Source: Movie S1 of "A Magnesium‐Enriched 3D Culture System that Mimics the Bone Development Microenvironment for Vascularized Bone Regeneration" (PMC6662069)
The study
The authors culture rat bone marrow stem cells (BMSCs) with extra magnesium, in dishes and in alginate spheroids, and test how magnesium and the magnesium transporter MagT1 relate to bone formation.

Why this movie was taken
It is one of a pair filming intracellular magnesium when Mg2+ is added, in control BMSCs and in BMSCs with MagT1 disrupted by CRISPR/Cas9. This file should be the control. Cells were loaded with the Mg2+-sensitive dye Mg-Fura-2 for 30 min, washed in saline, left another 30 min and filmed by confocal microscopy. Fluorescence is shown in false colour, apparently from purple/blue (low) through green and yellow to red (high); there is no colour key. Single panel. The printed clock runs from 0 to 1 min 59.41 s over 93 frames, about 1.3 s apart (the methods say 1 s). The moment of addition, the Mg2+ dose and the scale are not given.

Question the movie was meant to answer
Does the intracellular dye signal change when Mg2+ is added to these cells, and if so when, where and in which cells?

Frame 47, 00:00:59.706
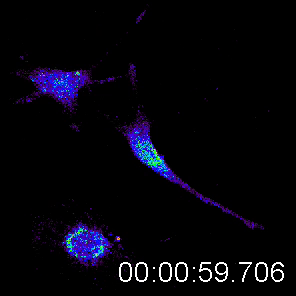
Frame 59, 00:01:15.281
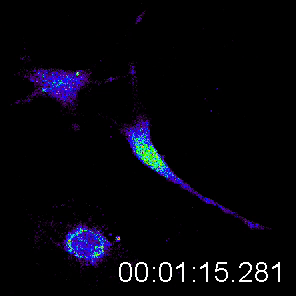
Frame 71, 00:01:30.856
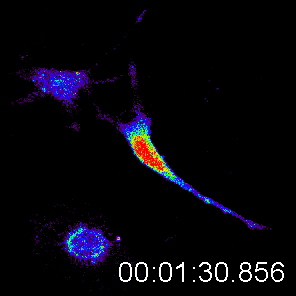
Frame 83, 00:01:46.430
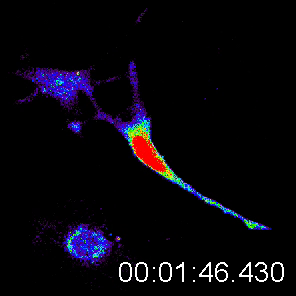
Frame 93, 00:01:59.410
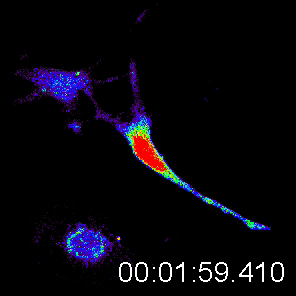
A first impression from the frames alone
One cell of three switches from a slow ramp to a steep second rise long after the shared step. Seen: all three cells share the first rise from about 36-38 s. Only the spindle cell keeps ramping, slows around 70-78 s, then climbs from mid-scale to the display ceiling, with the steepest part at about 80-86 s, while its neighbours stay level. Known: slow uptake through channels and transporters does not normally give a late jump, and Mg-Fura-2 also binds Ca2+ at high levels. Inference: a slow load followed by a sudden jump looks like a threshold being crossed. Candidates are release of Ca2+ or Mg2+ from stores or ATP, ATP loss freeing bound Mg2+, or a membrane becoming leaky. If so, the largest signal in the control film may not be transporter uptake, and including this cell in a control average could exaggerate a difference from MagT1-disrupted cells.

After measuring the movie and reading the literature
One cell's late signal surge spreads down its arms
After magnesium was added, one of three filmed control stem cells showed, about 40 seconds after a brightening shared by all three, a second abrupt rise in dye signal that began in its cell body and reached the ends of its arms some 10-25 seconds later; which ion or process caused it was not tested.

What could not be tested comes first. The film has one dye, read at an unstated wavelength, with no calcium control, z-stack or raw values. It can show that a second event happened and where it went, not which ion rose or why.

Seen: all three control cells brighten together from about 36 s and the two neighbours level off by about 52 s. In 1 of 3, the spindle cell, the slow climb continues, and at 79-80 s its core turns steep, 4.5% of the display range per second against 0.6% just before, while both neighbours stay flat. The first reader's observation is right, though smaller steps at about 61 and 95-102 s make a single "switch" too simple. Soma pixels at every starting level jump together, so the colour scale is not the cause. Drift is under 1 px, but the outline at a fixed level grew, so swelling or a height change remains possible.

Also seen, and not listed by the first reader: the second rise moves outward. It begins in the soma at about 80 s, reaches mid tail at 88 s, the tip at 91-94 s and the ends of a fork at 104 s. Delay and sharp tip survive when only pixels above the display floor are used. The shared first rise shows no outward delay.

How it moves is open. Onsets advance almost linearly and the tip rises in 8 s where diffusion predicts 20 s or more; but fast diffusion fits the mid tail nearly as well as a free curve, and with a floor reaches R2 0.949 at the tip against 0.977. A self-propagating wave is not shown.

Inferred: a late calcium or mixed rise in one stressed or responsive cell, at slightly under even odds, with faster magnesium entry or release close behind. Slow published Mg2+ entry and known calcium interference favour the first; quick Mag-Fura-2 rises in muscle stem cells, the nearest known work, favour the second. "Threshold" and "not transporter uptake" are untested.

The paper prints this cell in Fig 3h as its example of uptake, without remarking on the jump, and its time labels seem to be frame numbers. None of 3 disrupted cells has a late event, and a planted +60% jump would have been seen; 1 of 3 against 0 of 3 says nothing about MagT1. The spindle cell exaggerates the visible contrast, but does not create it: the other two controls also rise more than the disrupted cells, if both films share one display scale.

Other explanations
1. Faster Mg2+ entry or Mg2+ release in this cell (stores, ATP loss), about 35%. For: the fast diffusion fit; muscle stem cells show Mag-Fura-2 rises within 65 s of 10 mM Mg2+. Against: sudden onset long after the shared step. Not separable here.
2. Self-propagating wave instead of passive spread, about 12% (overlaps either ion). For: near-linear onset (residual 0.6 s against 4.1 s for distance squared); tip 10-90% rise 8 s against about 20-26 s predicted, still 8 s with above-floor pixels. Against: t50 separates the models less (1.2 against 3.5 s); driven diffusion fits the mid tail nearly as well as a free sigmoid (s=190: 0.953 against 0.977), and at the tip fast diffusion plus a floor reaches R2 0.949 against 0.977. Passive spread is therefore not rejected.
3. Local height, swelling or focus change, about 8%. For: growing outline. Against: unchanged neighbours and ordered arrival in separate branches.
4. Display artefact, about 3%. Against: checks.
5. Light damage as trigger: untested; wavelength and power not given.
6. Passage into the touching spread cell: its body rises 0.210 -> 0.222 (sd 0.004), its edge 0.064 -> 0.171 with the fork ends; overlap and coupling cannot be separated. One contact only.

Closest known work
Nearest: PMC11970462 (opened). Same: Mag-Fura-2, cultured stem cells, 10 mM Mg2+, rapid rise, smaller when a Mg2+ path (TRPM7) is removed. Differs: ratiometric, hundreds of cells; no second rise or spread along processes in passages read; its heatmap was not viewed. Left as new: a late, soma-first rise travelling to the process ends, in one cell.
PMC10717136 (opened): slow Mg2+ entry with furaptra, Ca2+-free bath. Differs: cell clusters, minutes.
PMC5397732 (opened): asynchronous spontaneous Ca2+ oscillations in human adipose MSCs, about 2 min; same one-cell timing, different dye, no Mg2+.
PMC5640625 (opened): astrocyte Ca2+ waves, 9-23 um/s; between cells and faster.
PMC2365293 (opened): preferred Magnesium Green to furaptra for confocal work; no Mg2+ challenge.
PMC8090859 (opened): Ca2+ overload after membrane injury; no Mg dye.

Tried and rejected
Made unlikely: colour-table step, drift and general focus shift, display floor as source of the delay and sharp tip. Not rejected: passive diffusion, swelling or local height change, coupling to the spread cell. Frame differences in a check show no jump suggesting a splice. Checks failed and a check stopped in its last part; redone in a check. Searches for Mg2+ waves or Mg2+-triggered Ca2+ events in BMSCs gave no match, but cover titles and abstracts only.

